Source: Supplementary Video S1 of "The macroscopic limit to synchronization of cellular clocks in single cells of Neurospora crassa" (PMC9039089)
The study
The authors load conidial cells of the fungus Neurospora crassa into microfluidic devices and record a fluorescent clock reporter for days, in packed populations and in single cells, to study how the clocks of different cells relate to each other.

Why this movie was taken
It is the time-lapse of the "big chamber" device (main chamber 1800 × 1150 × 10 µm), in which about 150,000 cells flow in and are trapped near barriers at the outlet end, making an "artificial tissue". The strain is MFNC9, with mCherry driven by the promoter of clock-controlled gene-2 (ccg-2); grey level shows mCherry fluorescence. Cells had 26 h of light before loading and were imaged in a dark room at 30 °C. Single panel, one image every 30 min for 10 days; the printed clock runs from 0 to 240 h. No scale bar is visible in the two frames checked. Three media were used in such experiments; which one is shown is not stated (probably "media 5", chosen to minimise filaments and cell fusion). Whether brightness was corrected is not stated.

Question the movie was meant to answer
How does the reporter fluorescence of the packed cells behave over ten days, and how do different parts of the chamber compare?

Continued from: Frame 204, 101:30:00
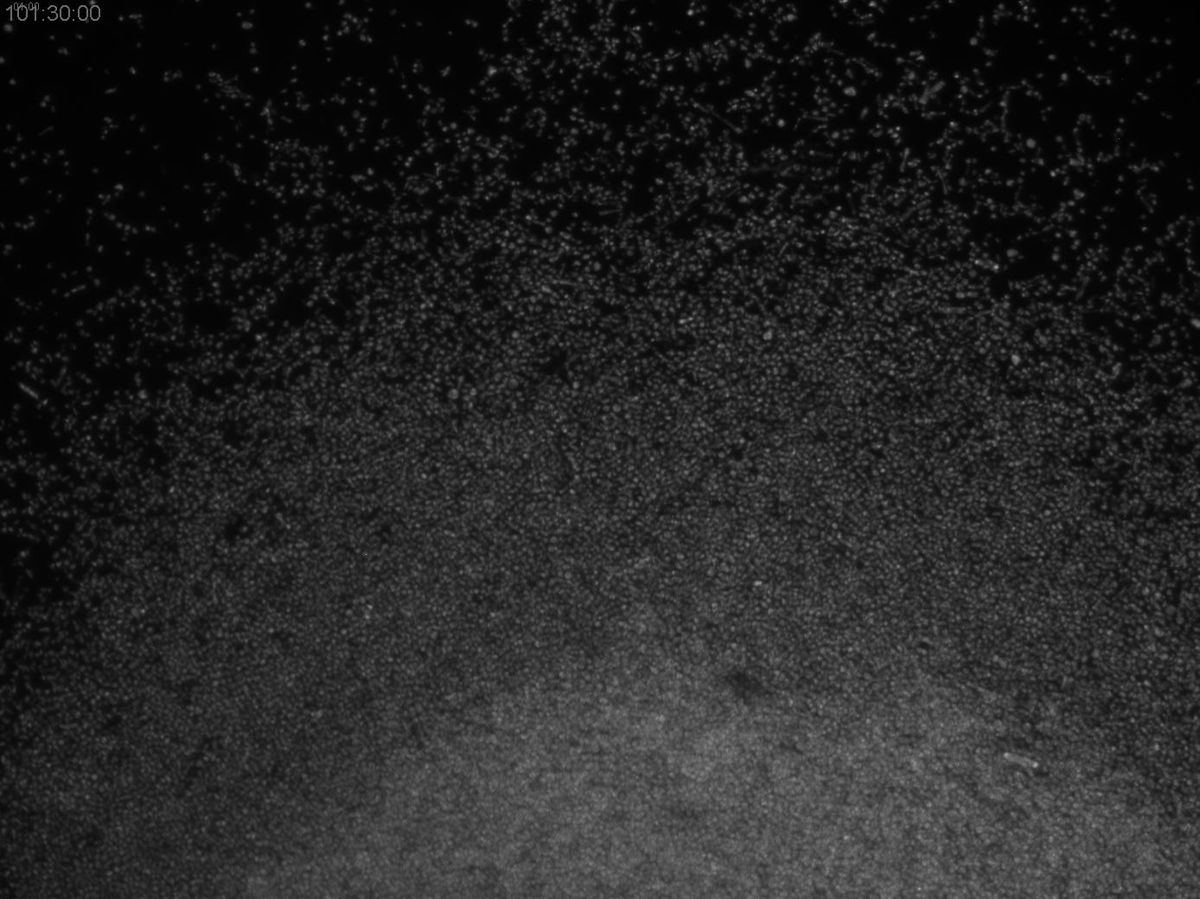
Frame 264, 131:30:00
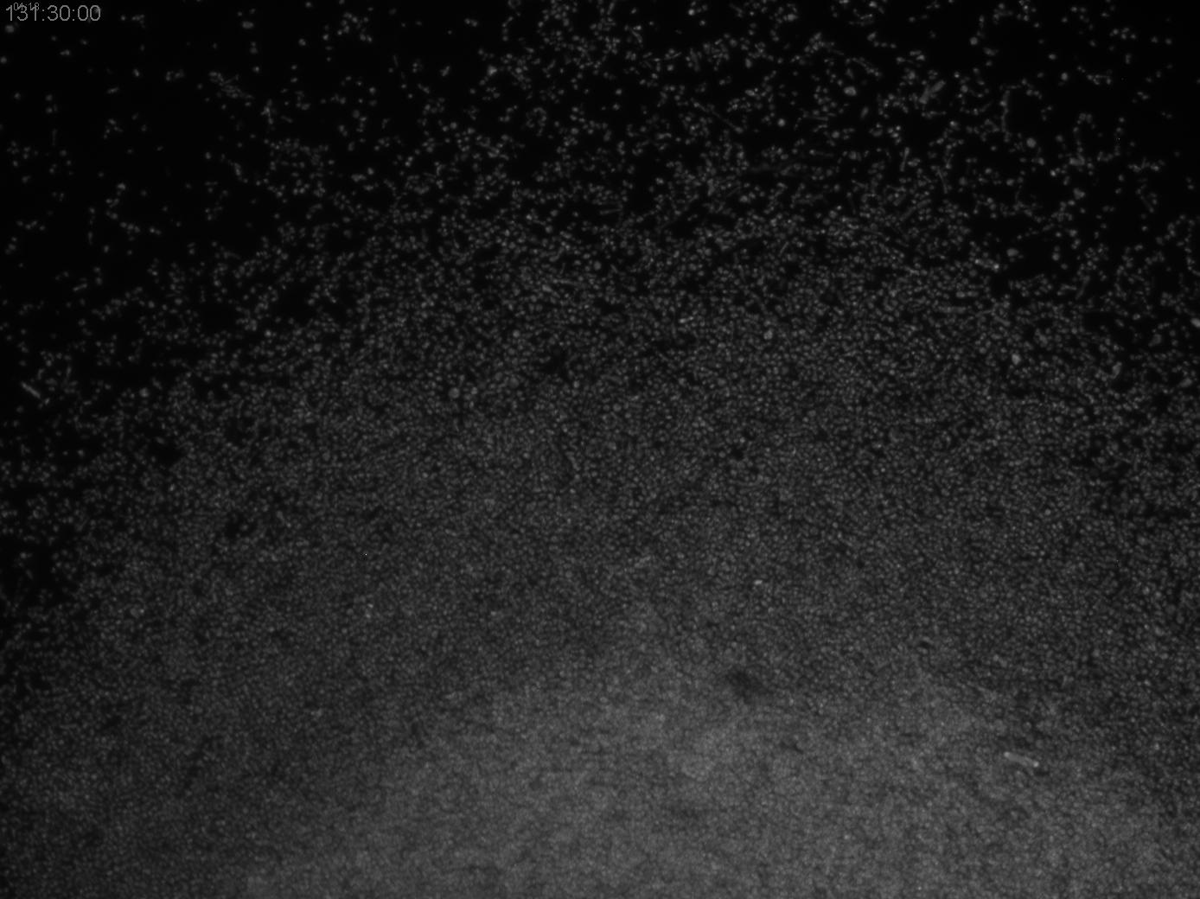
The packed conidia pass another shared mCherry peak near 103 h and then lose about 12% by the end of the interval. The fall is stepped: most comes before about 113 h, a hold with a very small rise to about 124 h follows, and then the decline resumes. The 103 h peak follows the one near 78 h by about 25 hours, and the weak shoulder comes some 21 hours later, so near-daily swings on a falling baseline are plausible, with the last one barely above noise. Core, sparser zone and isolated edge cells follow the same course without a visible delay. That tight agreement suits synchronised *ccg-2* output, but illumination that drifted would give it too, and brightness alone cannot separate these.

The cells themselves persist: the core's gap, elongated cell and bright conidia hold their places, with no obvious bursting or germination. Loose conidia regroup along one flank at about 102–106 h and then stay still, while most others keep their clusters, which suggests a local flow disturbance.

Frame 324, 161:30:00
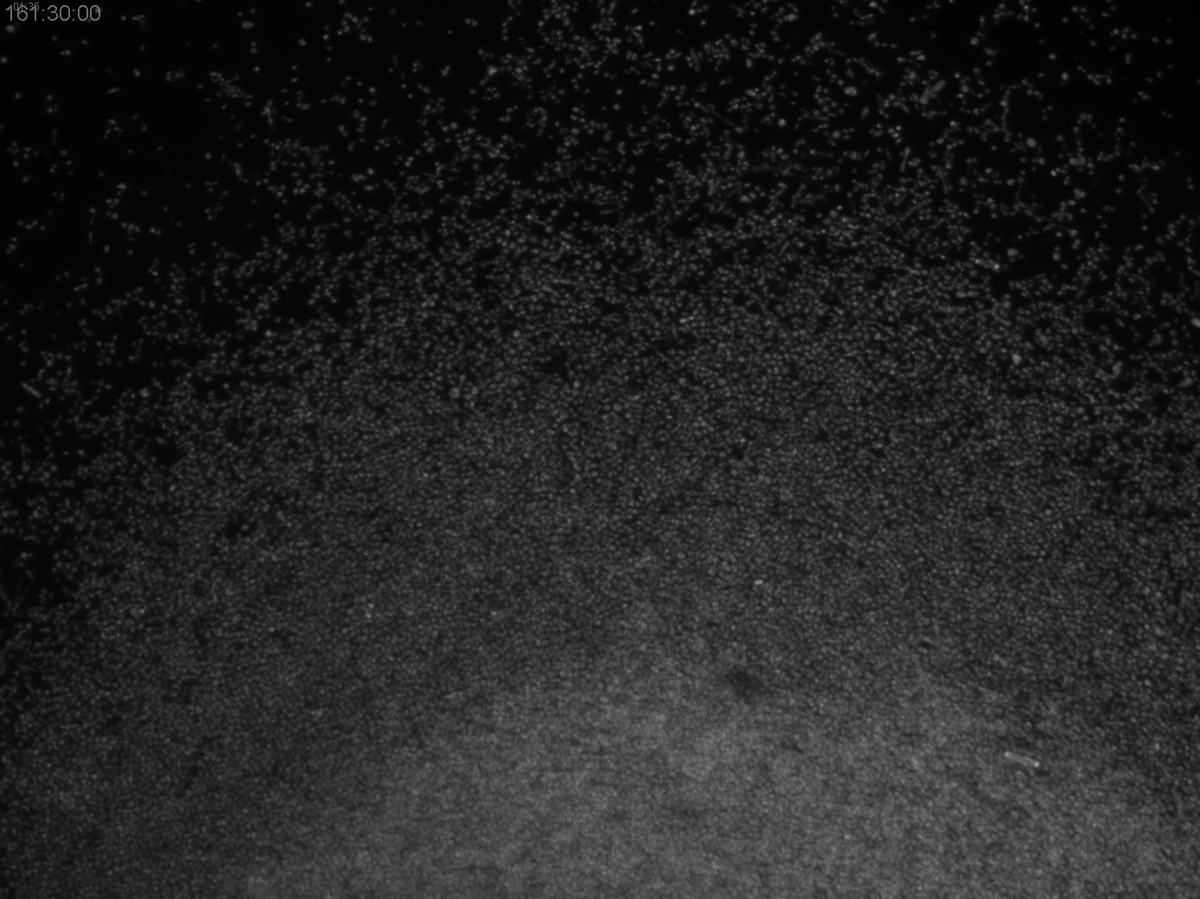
The packed conidia gain mCherry over these 30 hours. They reach a trough near 136 h, brighten by about 11% to near 155 h, dip by about 1% at 159 h, and end some 8–9% brighter than they began. Core, confluent zone and edge rise together, and isolated conidia read against their own surroundings rise too, so diffuse haze in the core is not the whole explanation. If illumination was steady, synthesis from the *ccg-2* promoter exceeded loss for about 19 hours. The trough is about 47 hours after the one near 89 h, close to two daily cycles, with only a weak swing between them. A common instrument change remains possible, because bright and dim cells gain in the same proportion.

No phase difference between zones is visible. The loose-edge conidia keep their clusters, and no spread of germ tubes is evident. A new event begins here: a few dozen scattered conidia among several thousand lose much of their fluorescence, on their own timing and without moving, chiefly after about 150 h. That is probably death or leakage of single cells, since bleaching would affect their neighbours too.

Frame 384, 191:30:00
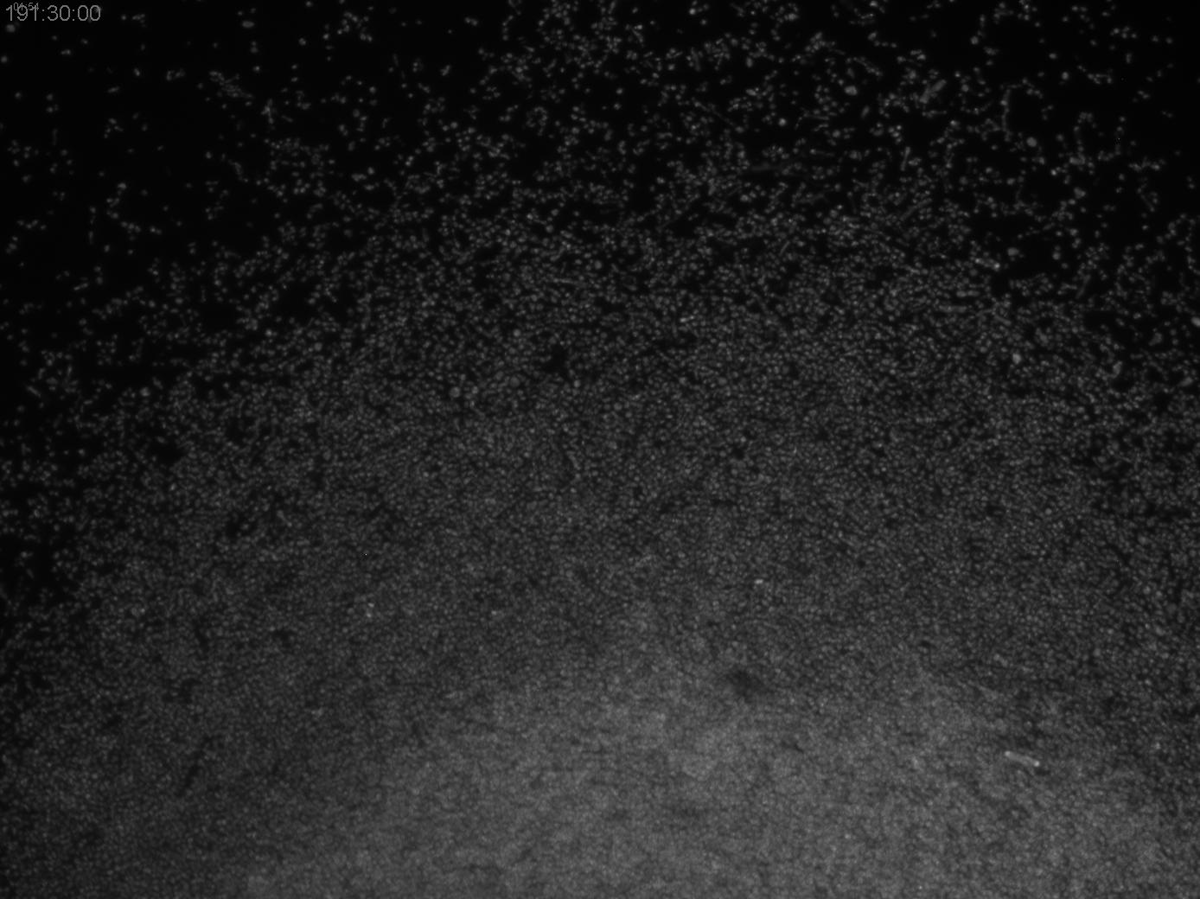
The packed conidia brighten slightly, by about 3%, to a broad mCherry maximum near 175 h, then lose about 4% and end only 1–2% dimmer than they began. Core, sparser zone and edge share this course, so no phase wave is evident. The swing is slower and shallower than those before 140 h, which suggests that any common *ccg-2* rhythm is losing amplitude, or that synthesis and loss are close to balance. Illumination or focus drift could also make so gentle a curve.

The clearest change is in single cells. About a hundred of some 7,400 followed conidia lose much of their mCherry without moving, in the core, the confluent zone and the loose edge. At the sparse flank a short rod-shaped cell fades within a few hours and leaves a faint ghost, and a longer rod beside it goes dark from one end, as if one compartment had emptied. Neighbours keep their signal, so flow or bleaching is unlikely; membrane failure and leakage of mCherry is probable. This is too few cells to account for the course of the population. The core's gap, elongated cell and most loose clusters stay in place, without visible spread of filaments.

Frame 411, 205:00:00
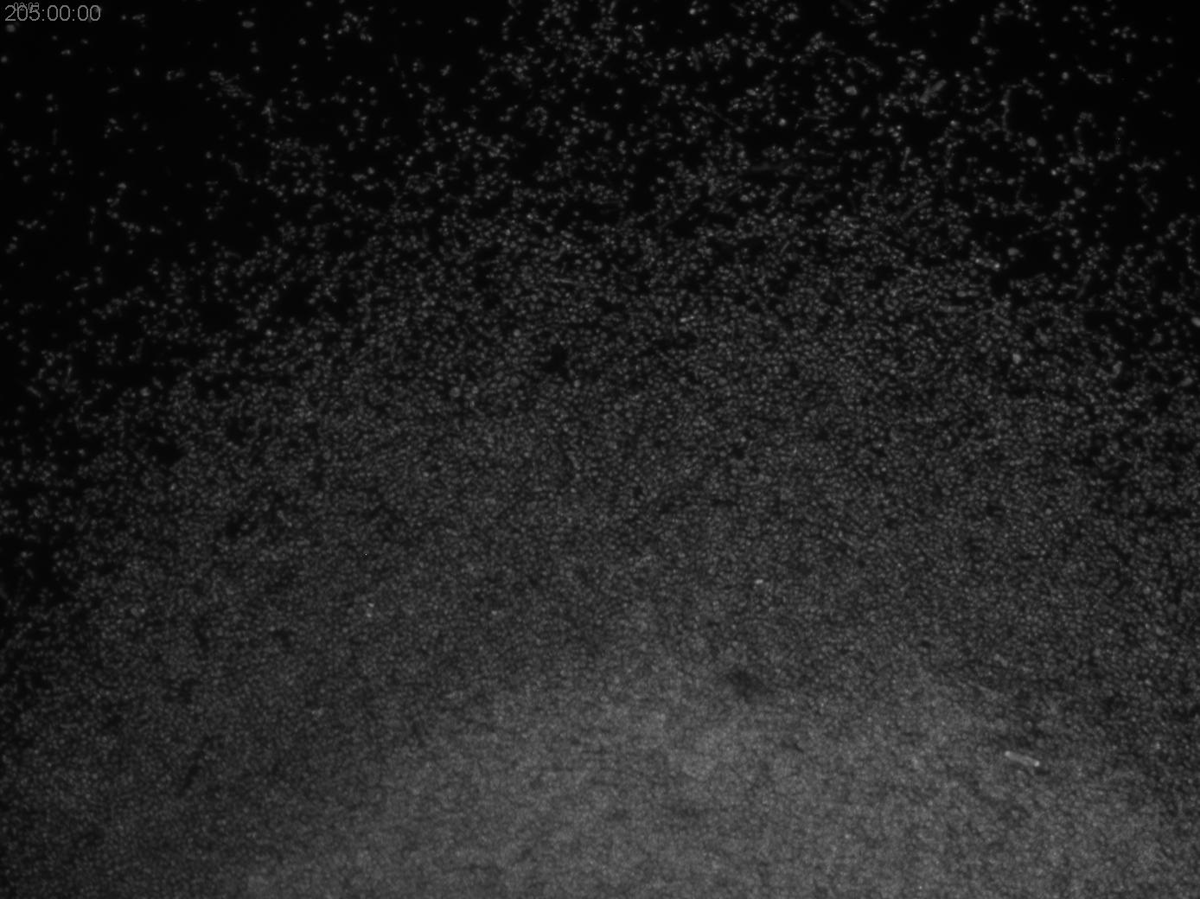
The packed conidia hold nearly all their remaining mCherry over these 13.5 hours. The core and the confluent zone end about 1% dimmer, with only a half-percent ripple on the way. Any 13.5-hour window of a 22 h rhythm should contain a peak or a trough, yet no clear reversal appears. Individual followed cells are just as flat, so the quiet population is not simply many strong rhythms averaged out of phase; the swings in reporter level have become very small in the cells themselves. That could mean that the clock output has damped, or that low promoter activity now barely moves the mCherry pool. Low residual synthesis offsetting most turnover and bleaching would explain the near-level signal, as would a small pool losing little per hour.

The dense and sparse zones keep their relative brightness. Even the loose-edge clusters stay put, so no visible flow disturbance reached them, and no new germ tubes are evident. A few dozen more scattered conidia go dim in place, so the reading comes from essentially the same, non-growing spores, minus a small number that are probably dying.

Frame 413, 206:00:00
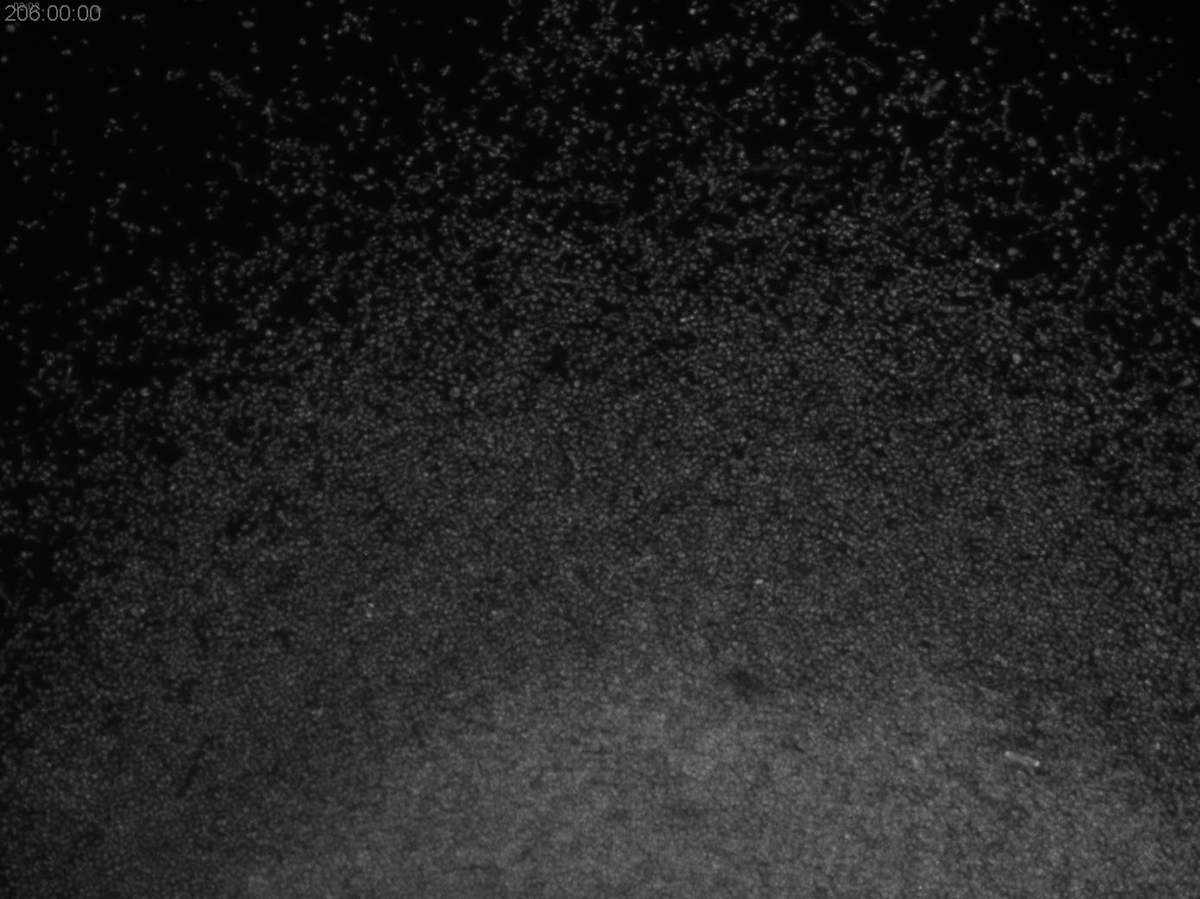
The conidia end this hour with the same mCherry and positions as they began, but every zone dips by about 2.5% in the single image at 205.5 h and recovers completely by 206 h. A stable reporter cannot be lost and remade across the whole population within an hour, so this is almost certainly a flicker of the lamp or exposure and not a response of the cells. One hour is under 5% of a 22 h cycle, and even a real shift in *ccg-2* promoter activity would barely alter a pool built up over days. The hour therefore says nothing about clock phase. It does show that illumination can change by a few percent, which is not small beside the shared swings of 2–11% seen earlier.

No abrupt event struck the population, such as widespread bursting or a surge of medium. Even the unwedged conidia at the loose edge keep their clusters, and no new germ tubes are evident, so the population remains non-growing and readable cell by cell.

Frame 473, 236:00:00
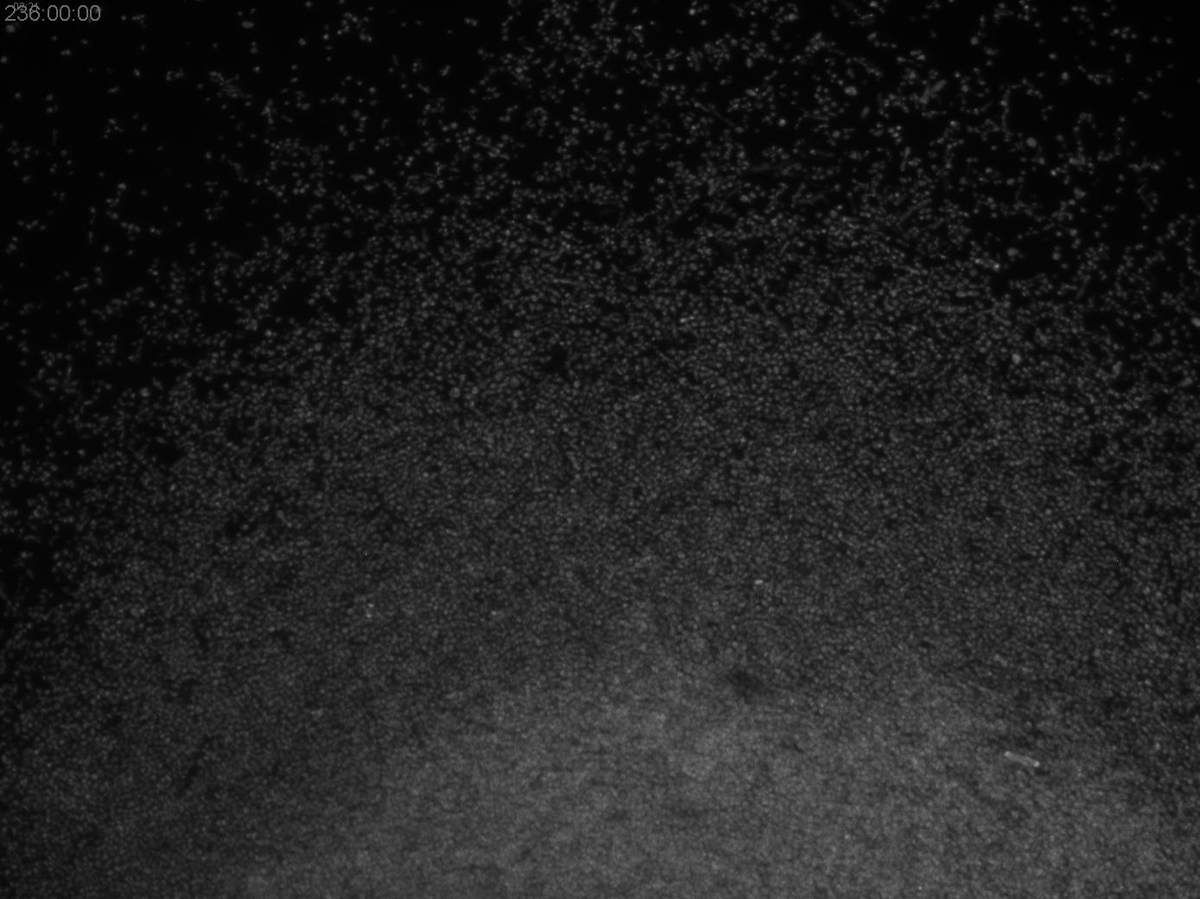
The packed conidia lose about 5–6% of their mCherry over these 30 hours, unevenly. For the first 27 hours the core and the confluent cells decline very slowly, by about 0.1% per hour, with no visible rise or fall of a daily rhythm. Then from about 233 h all zones drop together by nearly 3% in three hours. The long slow stretch suggests little net change in the pool: low *ccg-2* synthesis nearly offsetting turnover and bleaching, or a small pool losing little. The late drop is much faster than that balance and starts with a small renewed drift of the field, so a change in focus, illumination or chamber conditions is a likely contributor; a sudden fall in synthesis alone would act more slowly on a stable protein.

Dense and sparse zones fade together, so near the end of ten days there is still no visible phase wave, and single cells show no hidden strong swings. A few dozen more conidia go dim in place, probably by leakage or death. The rest remain traceable, because the core's gap, the elongated cell and even most loose clusters keep their places, with no evident germination.

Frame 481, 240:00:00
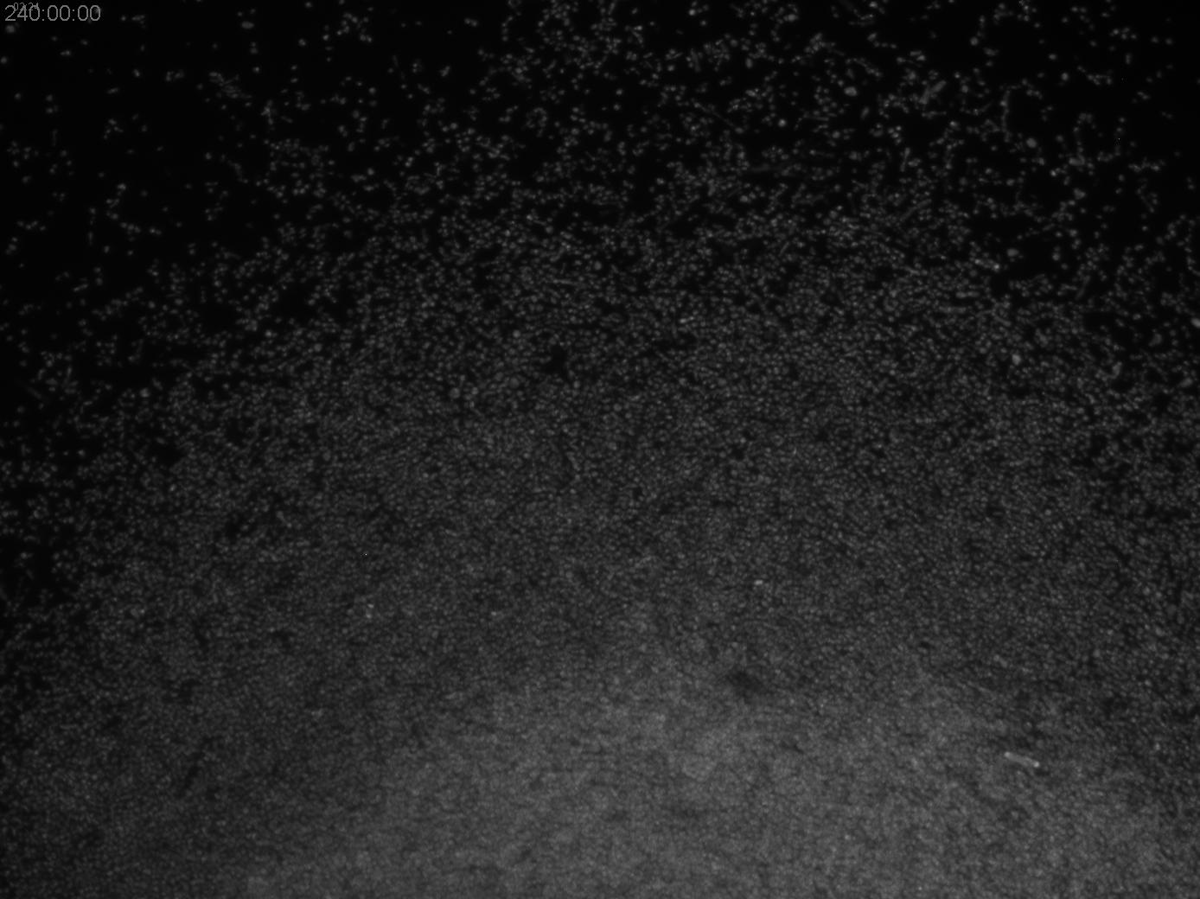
The packed conidia end the ten days still dimming: core, sparser zone and edge lose about another 2% of their mCherry in these last four hours. This is small to the eye but several times the usual change between images, and it continues the faster fall that began near 233 h. Four hours is under a fifth of a 22 h cycle, so the fall cannot be assigned to a clock phase, and a common optical change remains likely.

Over the whole run, the population loses about two-fifths of its early maximum mCherry, mostly before 75 h. On that fall ride shared swings, with peaks near 15, 51.5, 78 and 103 h, a shoulder near 124 h, and a broad high between about 155 and 175 h; afterwards they almost vanish. Dense and sparse zones turn together, with no phase wave, and single cells follow the same course. That fits synchronised, damping *ccg-2* output, but it does not exclude drifting illumination or conditions. The core's gap, elongated cell and bright conidia remain in place, and even the loose clusters hold still here without new germ tubes.

